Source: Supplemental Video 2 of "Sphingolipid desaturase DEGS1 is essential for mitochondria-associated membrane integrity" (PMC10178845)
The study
The authors compare skin fibroblasts from children with a leukodystrophy caused by DEGS1 mutations with control fibroblasts, and examine mitochondria and lipid metabolism. DEGS1 converts dihydroceramide to ceramide.

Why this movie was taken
It is the second of two control examples (labelled CTLchild_2); two other movies show patient cells. Live primary human skin fibroblasts, with no treatment mentioned, are stained with MitoTracker (mitochondria, red in the first frame) and imaged in 3D by confocal microscopy. In the last frame the mitochondria are drawn as computer-generated surfaces (Imaris); each disconnected mitochondrion has its own colour, so colour marks separate objects, not a different stain. Single panel. The printed clock runs from 0:00:00 to 1:08:30 (h:min:s). The supplement says 1-hour imaging; the methods give one image every 16 min for 4 h. Scale bar 10 µm. The videos were renamed after publication, so the numbering is slightly uncertain.

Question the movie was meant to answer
What shape are the mitochondria in control fibroblasts, and does the number of separate mitochondria change over time?

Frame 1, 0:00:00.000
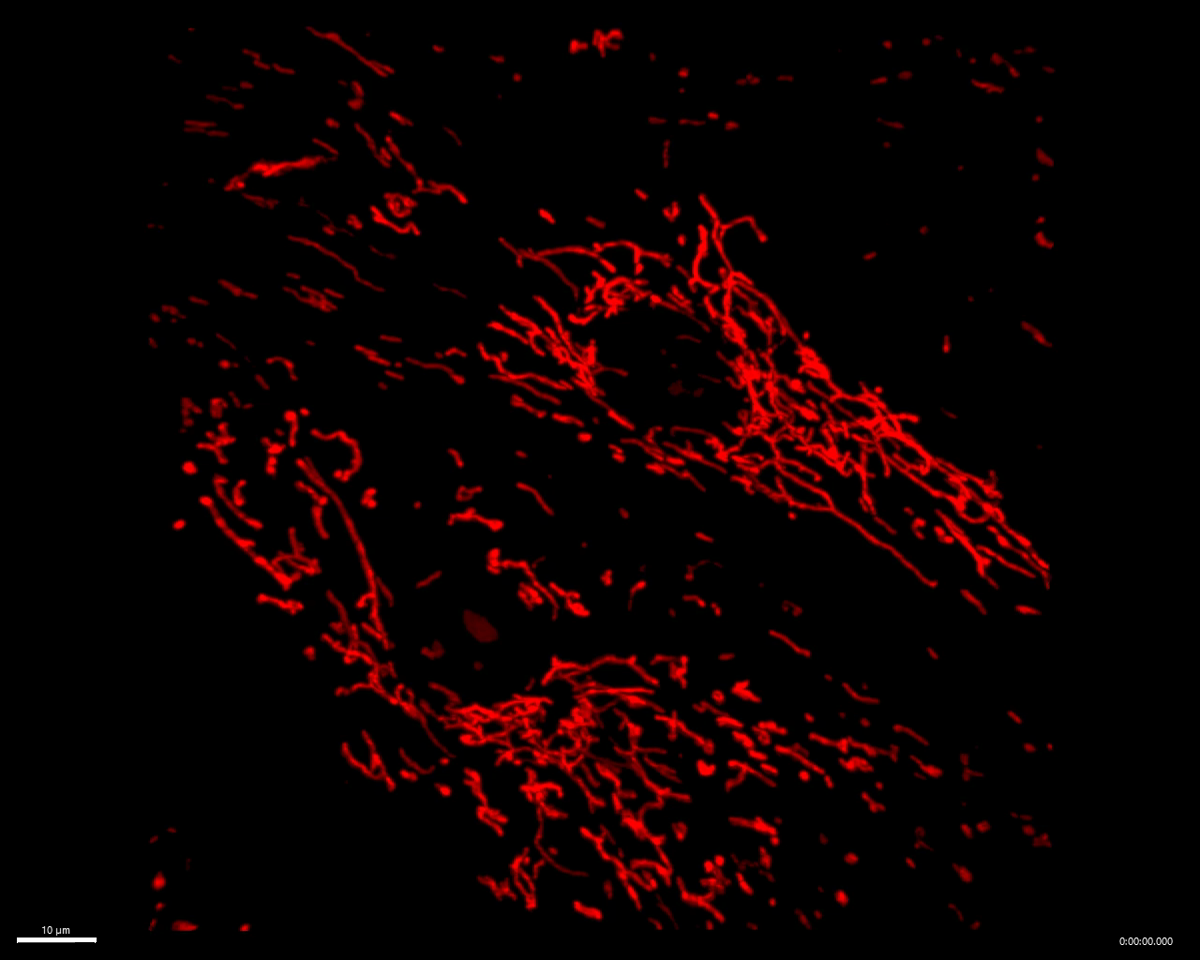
These primary skin fibroblasts are flat, elongated cells whose mitochondria form a population constantly remodelled by fusion (mitofusins on the outer membrane, OPA1 on the inner) and by fission, in which DRP1 constricts tubules, often where ER wraps them. In fibroblasts generally, motors carry mitochondria along microtubules, so the network tends to follow the cell's long axis. DEGS1 makes ceramide from dihydroceramide at the ER, and altered sphingolipids could shift the fusion-fission balance; this untreated control sets the baseline for shape and for the number of separate mitochondria over time.

At the start, fusion appears to have kept much of the population tubular. In the most complete cell, long, sometimes branched mitochondria surround an oval unstained space, almost certainly the nucleus, and run in parallel into a tapering process, one smooth tubule extending well over 10 µm. The neighbouring cell below is more mixed: a dense tangle gives way to separate short rods and dots toward its periphery, so control mitochondria are not one continuous network. MitoTracker labels the tubules along their length, consistent with polarized mitochondria if this dye is potential-dependent, but it does not measure respiration. Crossing tubules may only overlap in projection, and one time point cannot reveal fusion or fission rates.

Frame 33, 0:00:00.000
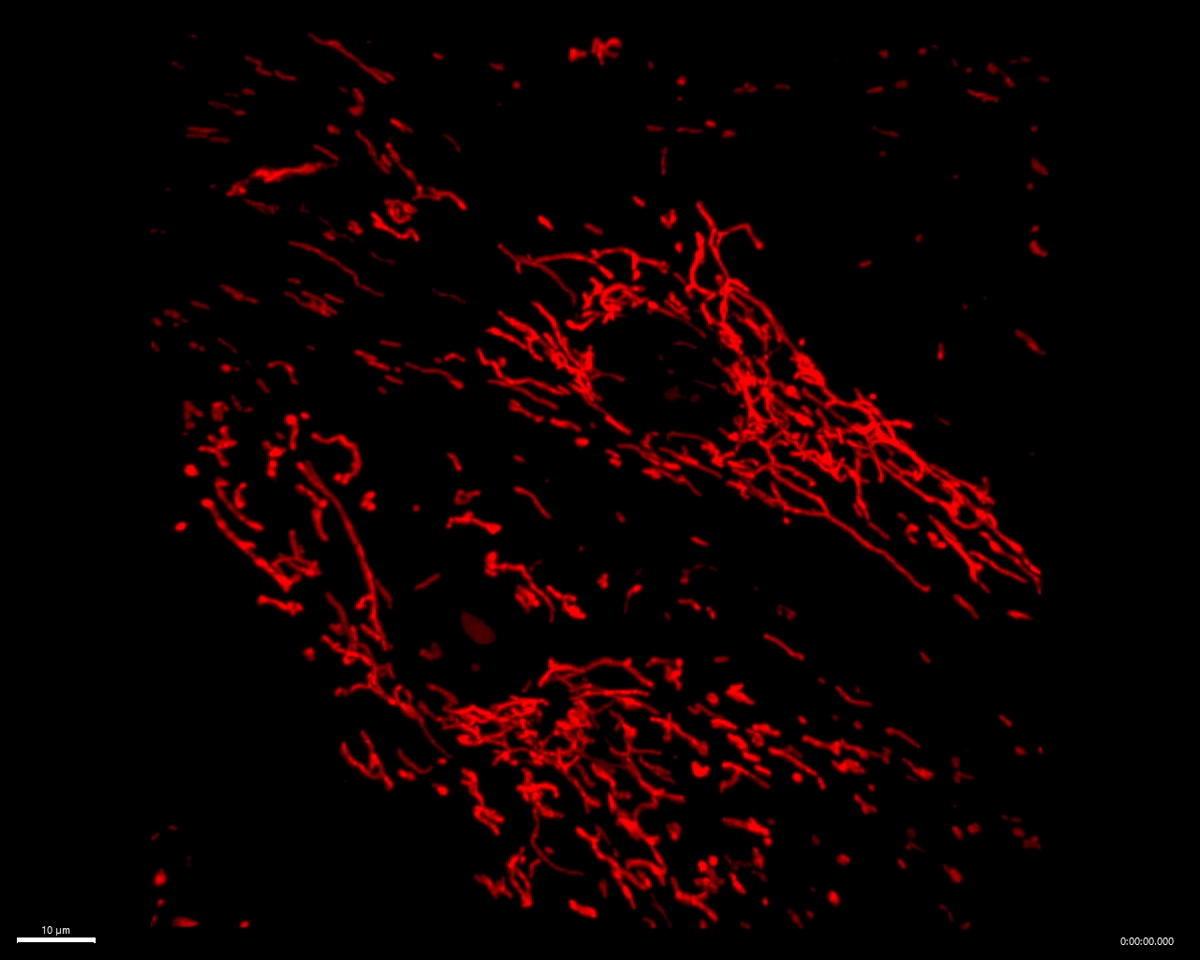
The mitochondria do not change over this interval, because no biological time passes: the clock stays at 0:00:00 while the same 3D stack is viewed from a slightly different angle. The small displacement and foreshortening of the tubules toward the tapering process are therefore neither transport along microtubules nor cell contraction, and no fusion or fission can be read from them.

The same branched tubules flank the nucleus, and the same rods and dots lie at the neighbouring cell's periphery. Their arrangement barely alters with the tilt, as expected if these spread fibroblasts hold their mitochondria in a thin layer, although so small a tilt is weak evidence and cannot settle which crossings are true junctions. Within the nuclear outline, a few faint threads are probably short mitochondria in the thin cytoplasm above or below the nucleus. Two rounded spots there are only about a quarter as bright as the network and resemble the dim oval in the neighbouring cell, so they may be weakly stained nucleoli instead. The baseline is still the mixed but largely tubular population described at the start.

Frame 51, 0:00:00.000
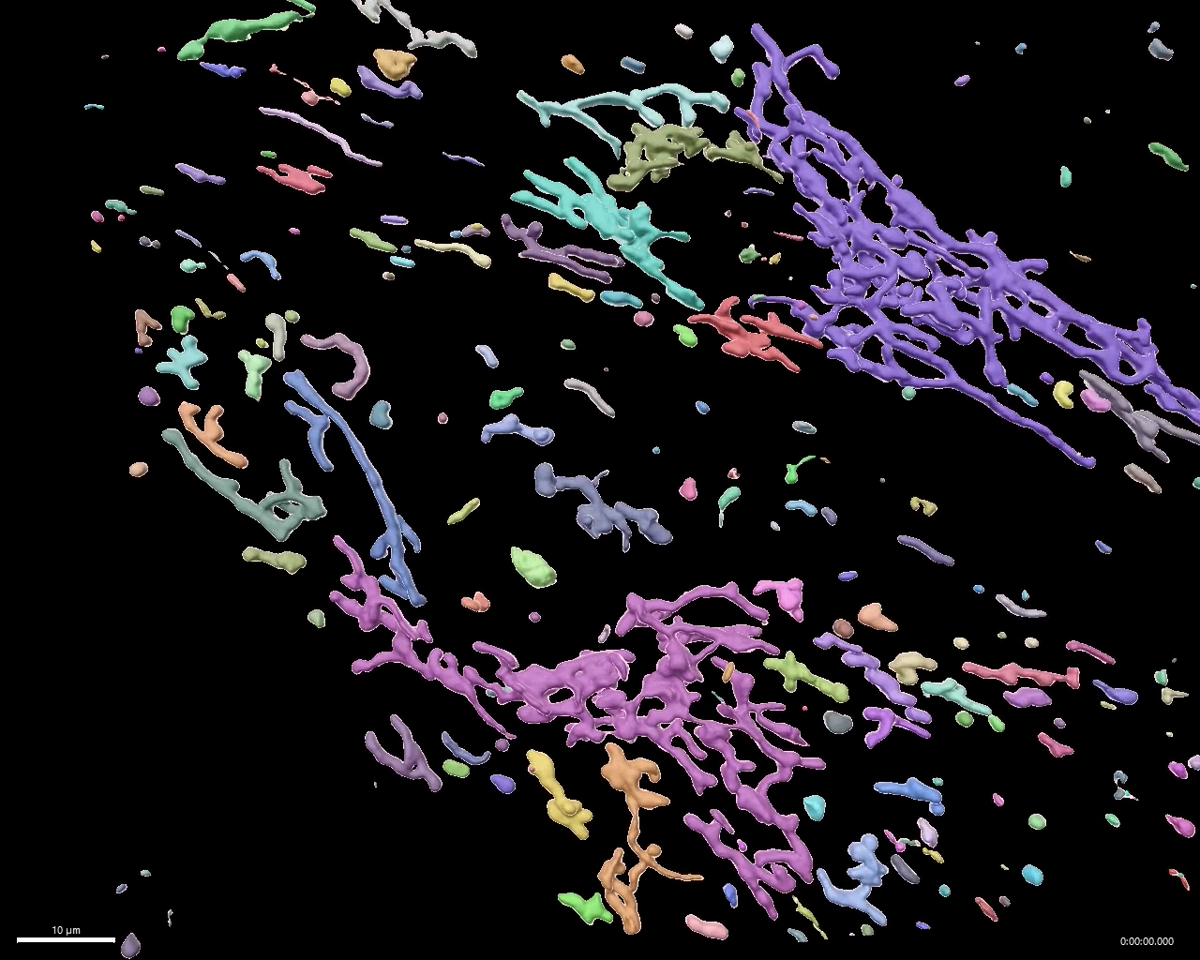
No biological time passes here, as the clock still reads 0:00:00. The mitochondria are now drawn as separate surfaces, which gives a first estimate of how connected each cell's population is. In the upper fibroblast, one very large branched network fills the cytoplasm from beside the nucleus into the tapering process, while several smaller branched mitochondria lie around the rest of the nucleus. The lower fibroblast also has one dominant network, surrounded by many short rods and dots. Where such networks are truly fused, they can share matrix proteins, mtDNA products and membrane potential.

The large networks are probably overestimated, because the surfaces are thicker than the stained tubules and can join neighbours that merely touch. The dim, smooth oval beside the lower network is also counted, but may be a weakly stained nucleolus.

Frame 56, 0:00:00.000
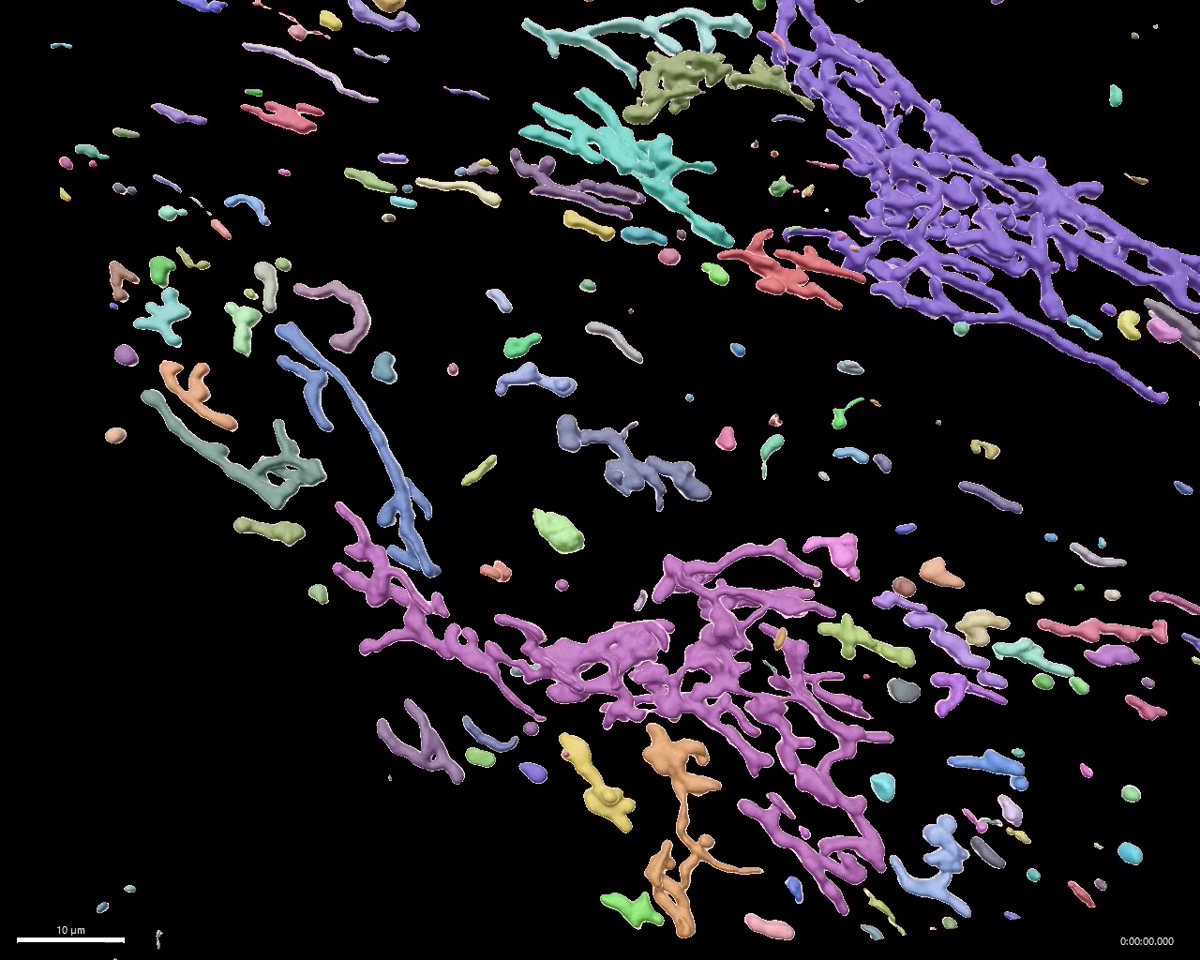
No biological time passes here either: the clock still reads 0:00:00, and the same mitochondria are seen closer and from another angle. The long tubule along the lower edge of the upper fibroblast's network seems to extend, and the small mitochondria shift relative to it, but neither is growth or transport. Every large network keeps its identity and branching, so no fusion or fission can be inferred.

The closer view does show how the upper network is built. Its tubules meet at many apparent three-way junctions and enclose small loops, rather than forming only parallel strands. In other cells, tip-to-side fusion makes such junctions and loops, so past fusion probably contributed here, although surfaces that merge touching tubules could create some of them. In the lower fibroblast, the thick, plate-like part of the network is more likely crowded, unresolved tubules than a true mitochondrial sheet.

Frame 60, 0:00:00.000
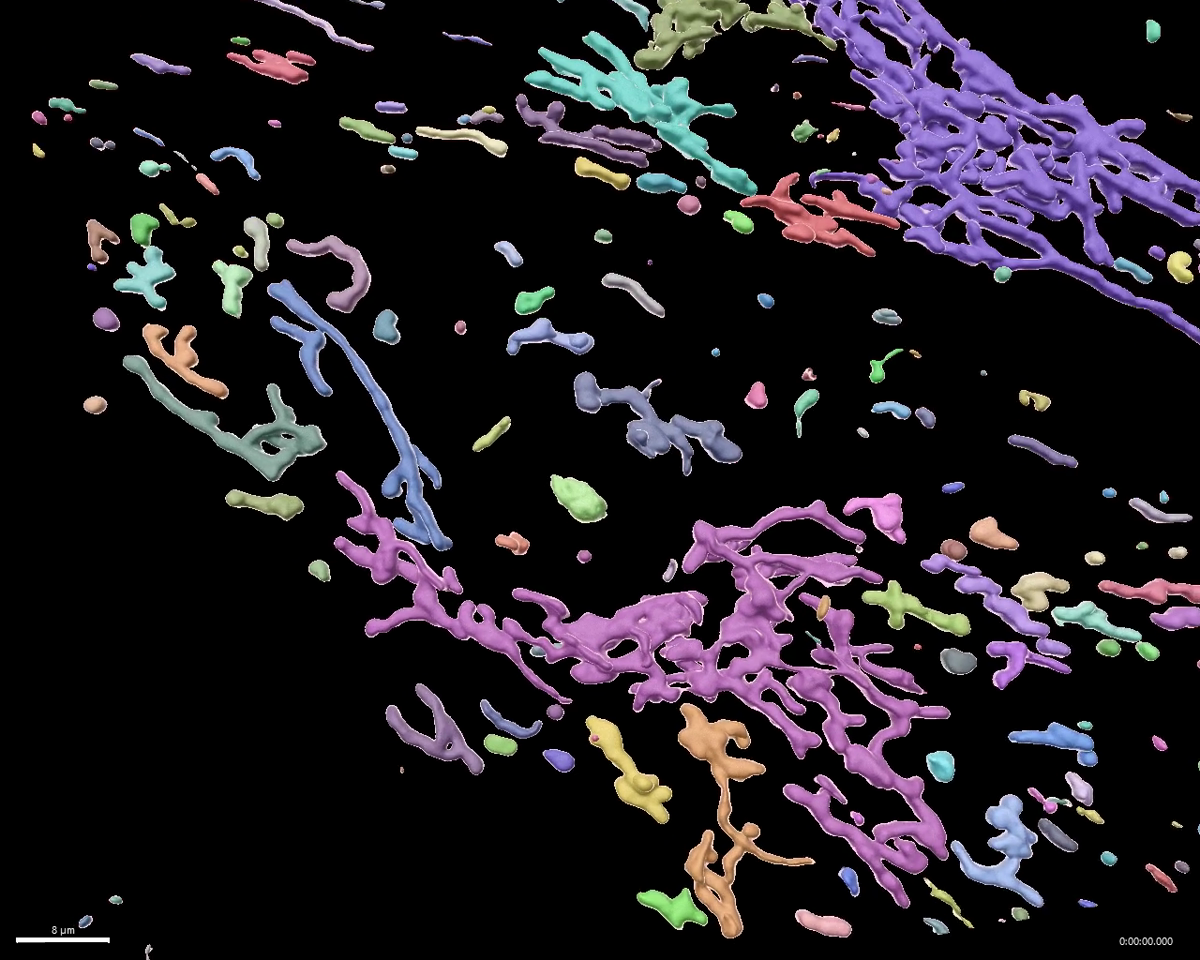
The mitochondria again do not change, because the clock still reads 0:00:00. The view only moves closer (the scale bar falls from 10 to 8 µm), and every separate mitochondrion keeps its outline and neighbours, so their spreading apart is not movement within the cells.

The closer view shows how fragile connectivity is in the lower fibroblast. Its dominant network is a patchwork of thick, crowded regions joined by slender links, and the branched mitochondrion just beneath it has swollen parts joined by a thin neck. Losing one such link, by DRP1-driven fission for example, could split off a large piece and raise the count by one. Necks can precede division, but they can also be stable thin tubules or dim stretches narrowed by the surface threshold, and a single time point cannot separate these. The count should therefore be read alongside mitochondrial size and shape.

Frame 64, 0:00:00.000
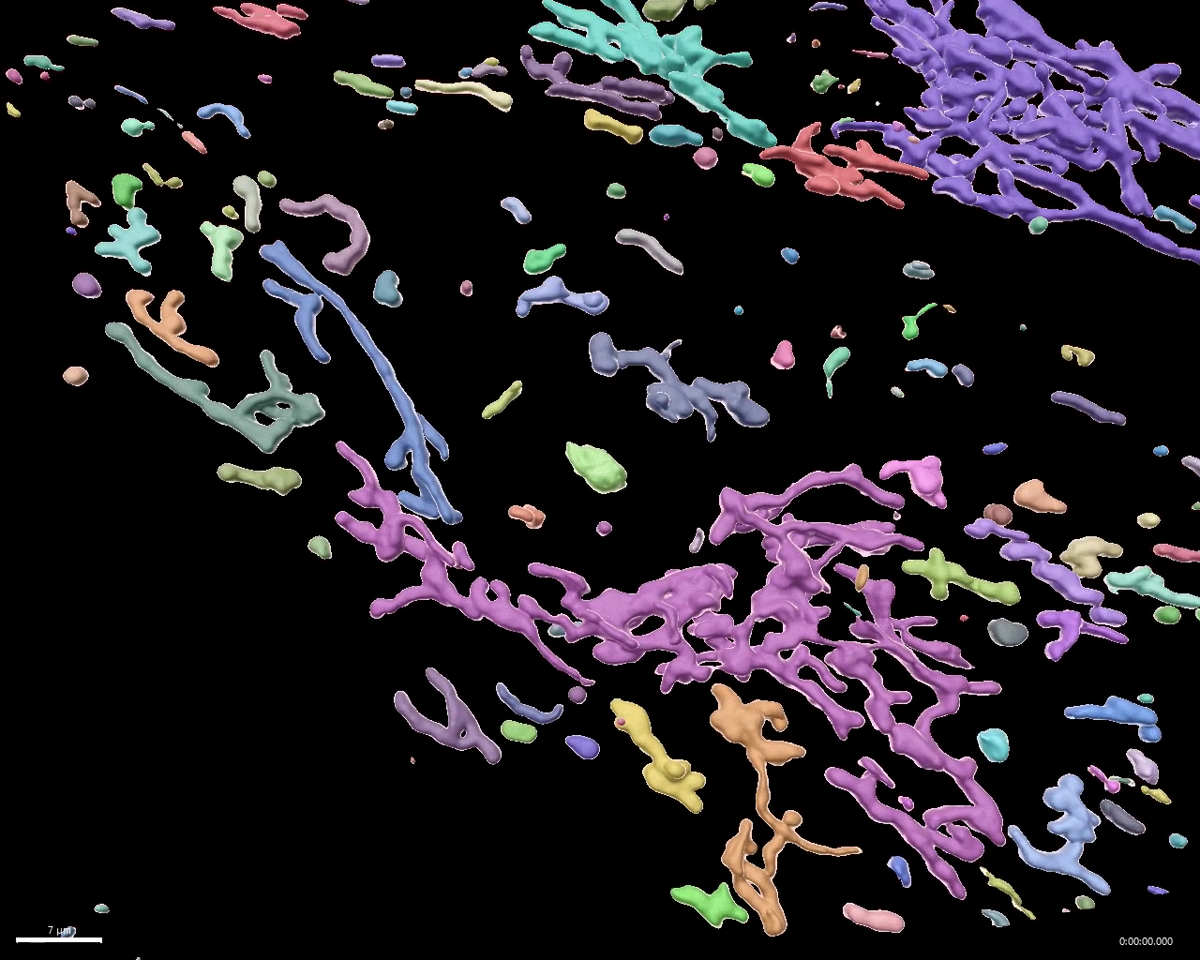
The mitochondria still do not change: the clock reads 0:00:00, and each one keeps its shape, branches and neighbours as the view moves closer (scale bar 8 to 7 µm). The widening gaps between them are not movement.

The lower fibroblast does show that a separate mitochondrion need not be a fragment. One long, sparsely branched tubule, roughly 25 µm by the scale bar, ends within a few micrometres of the dominant network yet is counted apart from it, while many dots nearby measure only about 1 µm. If the gap is real, and not a dim link lost to the surface threshold, that tubule is a plausible future fusion partner, since mitofusins can tether outer membranes only once they touch. Such a fusion would lower the count by one, exactly as would a dot joining the network, though it would pool far more matrix. Later time points must show whether either happens.

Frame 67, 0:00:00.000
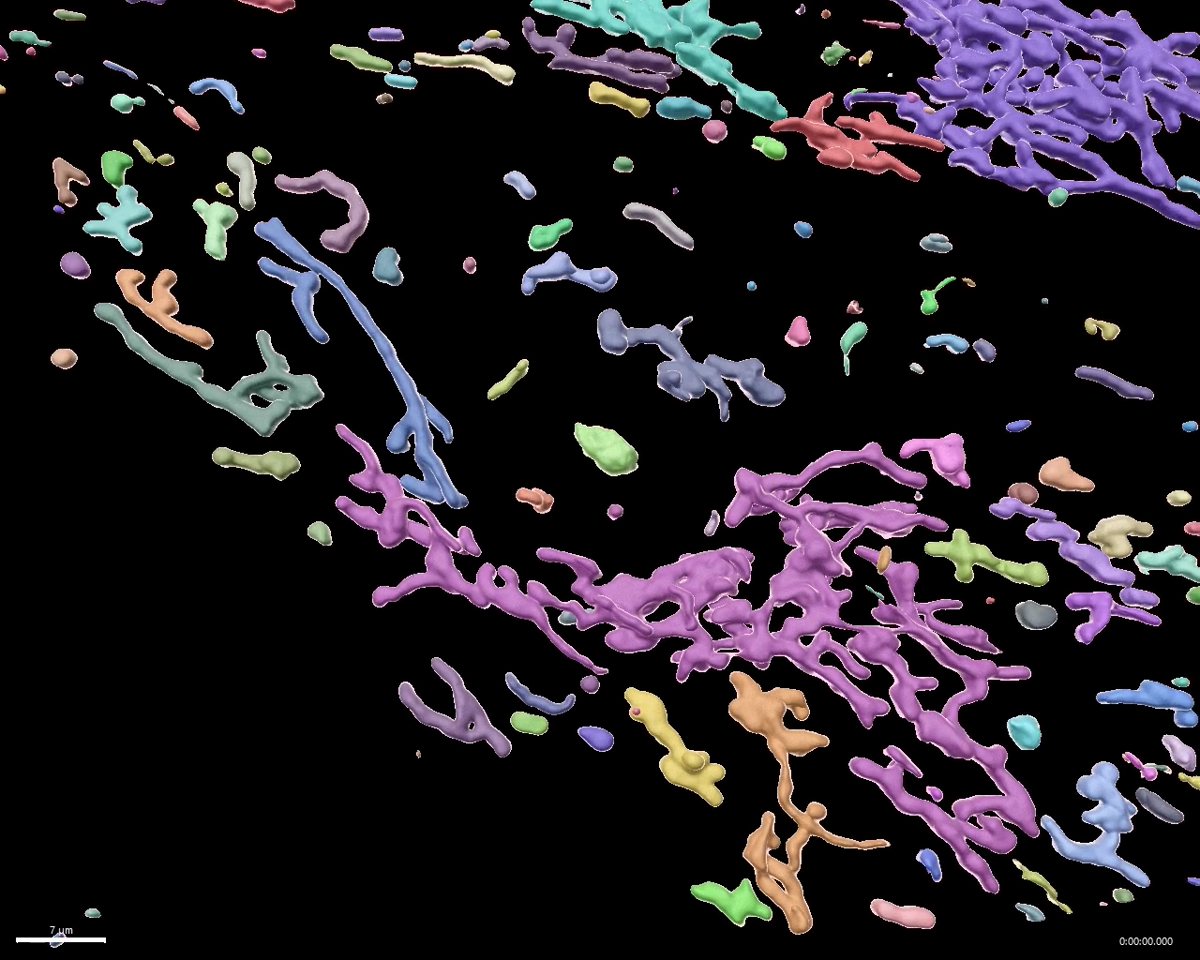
The mitochondria remain unchanged, as the clock still reads 0:00:00; each keeps its shape, branches and neighbours as the view moves slightly closer, so the apparent spreading is not movement and the count does not change.

Among the separate mitochondria beside the lower fibroblast's network, one beaded, segmented mitochondrion lies almost end to end with a short rod at its tip, both along the same line. Such alignment would be expected if a longer tubule had recently divided and its daughters had not yet moved apart, but two mitochondria sharing one microtubule track, or a single tubule with a dim stretch below the surface threshold, would look the same. Later time points could help: recent daughters may drift apart or re-fuse, whereas a gap that flickers open and shut without either piece moving would point to the threshold, making the count change without true fission or fusion.

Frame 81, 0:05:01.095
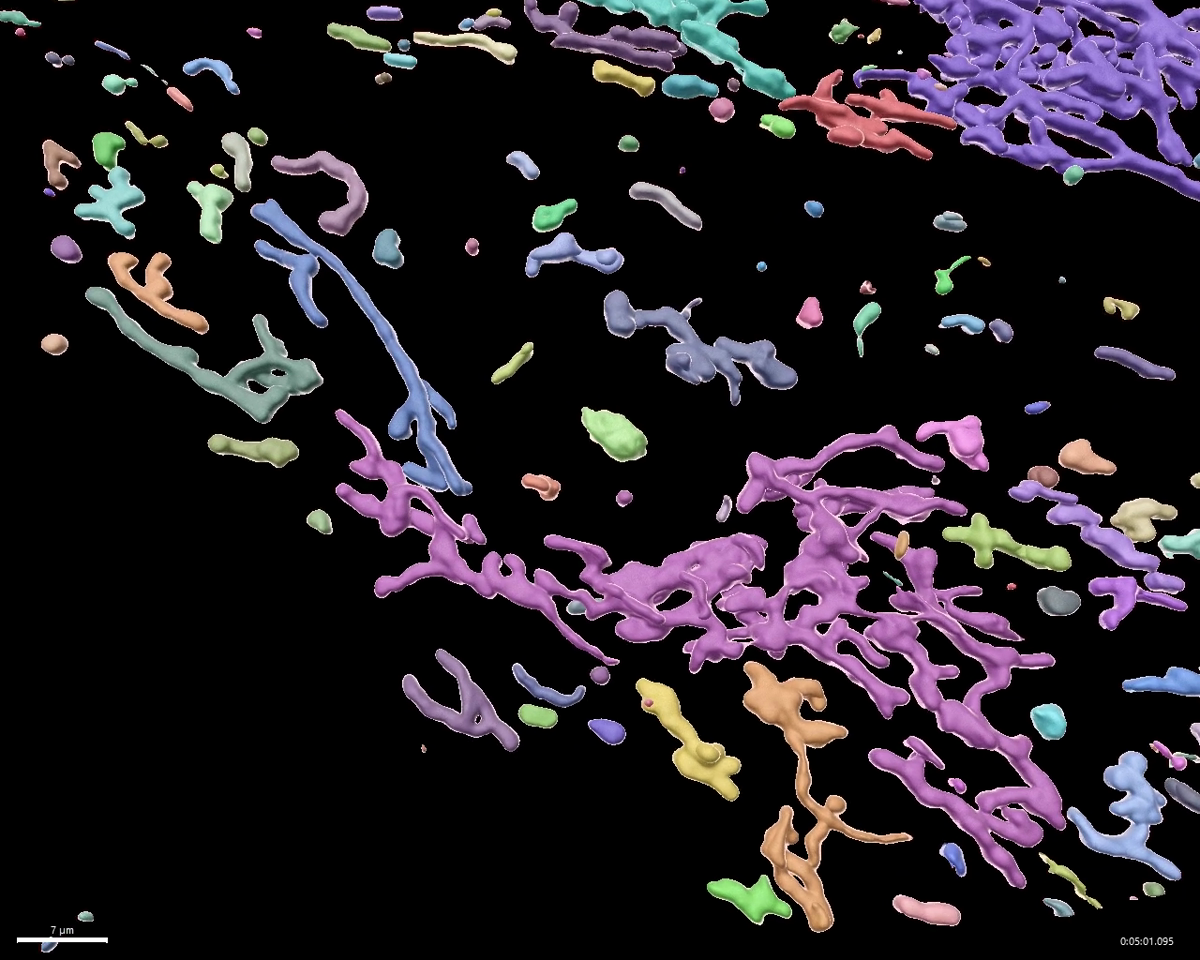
The mitochondria show no fusion, fission or transport here, even though the clock has advanced to 0:05:01: every separate mitochondrion keeps its outline, branches and neighbours, and the slight shift of the whole field reflects a continuing change of view. Such exact preservation is itself unlike living mitochondria. In other cultured fibroblasts, tubules wiggle, slide along microtubules and sometimes divide or fuse within five minutes. With one image every 16 minutes, the same first stack is probably still being displayed while the clock runs between acquisitions.

The thin neck in the branched mitochondrion beneath the lower fibroblast's network, and the gap between the beaded mitochondrion and its neighbouring rod, are both unchanged. This therefore cannot show that the neck is stable, or that the gap is a lasting separation. The count is also unchanged, but this is not yet evidence of balanced fusion and fission; that test needs a newly acquired stack. With such sparse sampling, a tubule could divide and re-fuse between images unseen.

